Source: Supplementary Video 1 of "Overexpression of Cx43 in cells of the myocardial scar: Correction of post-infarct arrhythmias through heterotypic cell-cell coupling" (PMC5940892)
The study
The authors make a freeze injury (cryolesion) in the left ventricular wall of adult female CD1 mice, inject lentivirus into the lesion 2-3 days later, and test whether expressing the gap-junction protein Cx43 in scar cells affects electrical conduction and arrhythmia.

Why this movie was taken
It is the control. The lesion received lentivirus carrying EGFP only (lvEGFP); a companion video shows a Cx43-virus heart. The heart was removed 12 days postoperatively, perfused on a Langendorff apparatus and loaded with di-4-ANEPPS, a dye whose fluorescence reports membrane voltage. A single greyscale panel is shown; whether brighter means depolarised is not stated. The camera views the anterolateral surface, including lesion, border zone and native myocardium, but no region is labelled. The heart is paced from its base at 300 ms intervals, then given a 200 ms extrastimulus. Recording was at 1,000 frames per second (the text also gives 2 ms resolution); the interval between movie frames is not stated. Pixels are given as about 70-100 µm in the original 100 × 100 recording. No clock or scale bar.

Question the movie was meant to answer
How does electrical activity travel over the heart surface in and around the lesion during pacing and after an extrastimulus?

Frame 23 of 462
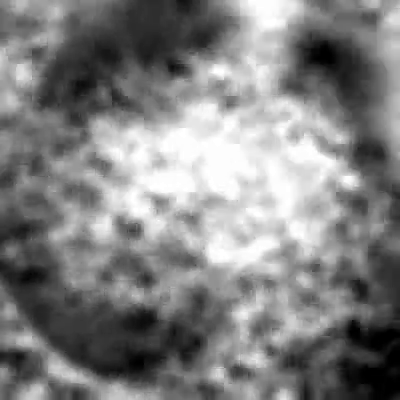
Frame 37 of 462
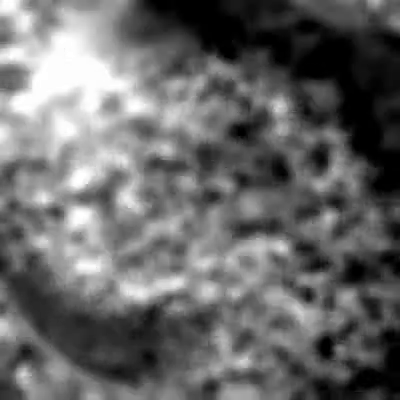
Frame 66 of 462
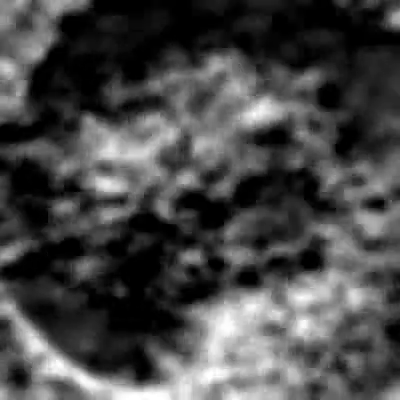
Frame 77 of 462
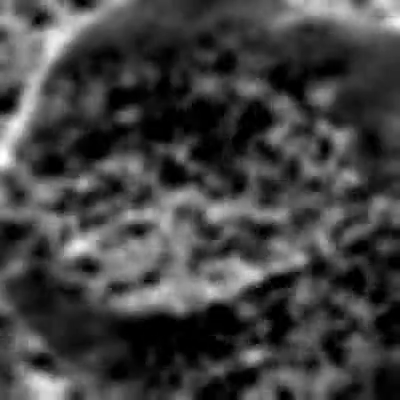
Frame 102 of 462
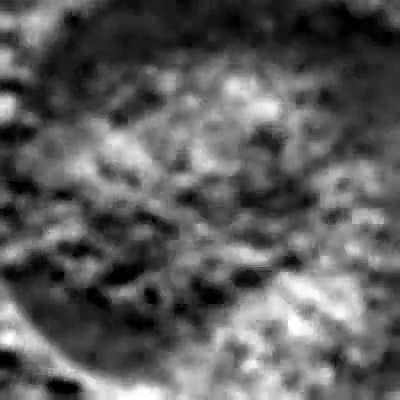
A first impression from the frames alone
A beat-linked signal crosses the probable lesion ahead of the surface wave without exciting its neighbours. Seen: in all four beats the patch brightens just after the right-hand margin (23, 170-172, 317, 422-424), and its lower left is bright while the adjoining lower-left muscle is still dark (about 30, 181, 330, 435-436). That muscle later fires from its left end, not along the shared border. Inference: possible sources are deeper myocardium under a shallow scar, surviving strands that cannot drive the border, or passive current through coupled scar cells. The early lead argues against simple passive spread from the later rim wave. If it is deeper muscle, part of the wall is conducting faster than its surface, in a heart with no added connexin.

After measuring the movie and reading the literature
An early electrical signal crosses the heart scar
In one control mouse heart a faint light signal linked to each of four beats enters the frozen scar and runs ahead of the muscle beyond it, but the movie cannot show whether it comes from scar cells, surviving muscle fibres or deeper muscle seen through the thin wall.

What cannot be tested comes first: this movie has no depth, no second wavelength, no raw amplitudes and no histology of the same heart, so the source of the signal stays open. All counts are from one control heart.

The heart is paced at its base and excitation appears at the right of the frame. Beats fall 150 and then 100 frames apart, matching 300 and 200 ms, so each frame is 2 ms. Visible muscle fires in a ring: right margin, top, upper left, left edge and last the lower-left band, about 70 ms after the margin. This is the orbiting wave the authors describe.

Inside the ring the mottled patch coincides with the area encircled as infarct in Fig. 4a. Its right half and centre brighten in 4 of 4 beats, 5 to 13 ms after the margin, far above diastolic noise. The centre leads the top rim in 4 of 4 beats, by 17-22 ms. The upper-left patch leads its rim in 3 of 4; beat 3 is double-humped and shows no lead. The lower-left patch rises early in each beat, but its size passes only the 95% noise limit, its beats do not correlate above chance, and the strip on the shared border does not repeat. The far left follows the left rim. So the observation holds for most of the patch and not firmly for its lower left.

The first reader rightly excluded spread from the later rim; a scatter model from that rim also gives wrong times. But the early right margin could still feed passive current, so the lead does not exclude coupled scar cells. Nor is the patch clearly faster than the surface: 0.16-0.27 mm/ms, slower than right-hand muscle. It exceeds the paper's 0.04-0.05 mm/ms for control scar.

I lean towards muscle behind or beneath the thin scar. A similar mouse study put foil in the right ventricle to remove septal light; I found none here. This is inference at about 40%. Motion is less likely but not excluded.

The Cx43 heart agrees only in part: the right of its circled area leads the top-left edge in 4 of 4 beats, but the lesion centre lags its neighbours in 4 of 4. That counts against a general rule, and against thin-scar light as a universal cause.

The paper reports scar signals, and Fig. 4a plots the early patch, but the lead is not remarked on. Entrained scar signals are known, nearest in PMC4886689 and PMC6199960. What is left as new is the measured lead over an uncaptured far rim, in one heart.

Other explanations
1. Passive current through coupled scar cells, fed from the early right margin (about 25%). FOR: the authors' reading; trans-scar spread in PMC4886689; the lead over the far rim does NOT exclude this feed. AGAINST: distance of roughly 2-4 mm, speed, nearly absent Cx43 in lvEGFP scar. Raw amplitude against distance would decide; the display seems scaled per pixel (inference).
2. Surviving strands in or under the scar that do not drive the border (about 20%). FOR: ordered spread. AGAINST: the paper reports no surviving myocytes, though not shown for this heart.
3. Motion (about 10%). FOR: no uncoupler found; oscillations near 30 and 55 Hz in the patch. AGAINST: one sign in all right/centre pixels, ordered spread, only 5-13 ms after the margin.
4. Blur from visible surface muscle (about 5% for right/centre; likely for far left). AGAINST: timing mismatch; stray signal outside the heart edge fades within about 3-6 px. FOR: a free NNLS mix of rim traces fits right/centre with R² 0.94-0.96, and lower left with 0.95, using distant sites.

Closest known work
PMC4886689 (opened), nearest: mouse cryo- and current-injury scars, di-4-ANEPPS. Same: scar signals and passive trans-scar spread, with early activation at the far border when muscle paths are cut or blocked. Different: blebbistatin, septal light blocked with foil, and the far border IS excited.
PMC6199960 (opened): rat infarcts, two-photon depth recording. Same: low-amplitude scar signals with variable delay (none in two hearts, 40 ms in one); muscle signal beneath inert border scar. Different: ligation, 4-5 weeks, small fields; no lead over a far rim in the passages read.
PMC5940892 (source, opened): scar signals reported.
Left as new: only the measured lead over an uncaptured far rim, in one heart.

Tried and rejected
Random noise: rejected for right/centre/upper left, not for lower left. Duplicate frames: none. Distance-weighted scatter from the visible rim: wrong times except far left; a 40 px kernel also fails, giving 17 everywhere. NNLS mixing fits well but uses distant sites; as a control the same fit explains only R² 0.13 of the top rim; not used as proof either way. 'Deeper wall conducts faster than surface': not supported; the patch is slower than right-hand muscle and only about 1.3-1.5 times my uncorrected top-rim estimate. S2 dissociation: lower-left rim delayed 10.9 frames, lower-left patch 6.3, but right/centre (2.1-2.2) about as much as the muscle strip firing at the same time (2.9): weak. My first statement that nothing repeats in the Cx43 movie was too strong: the right part of its circled area does lead.

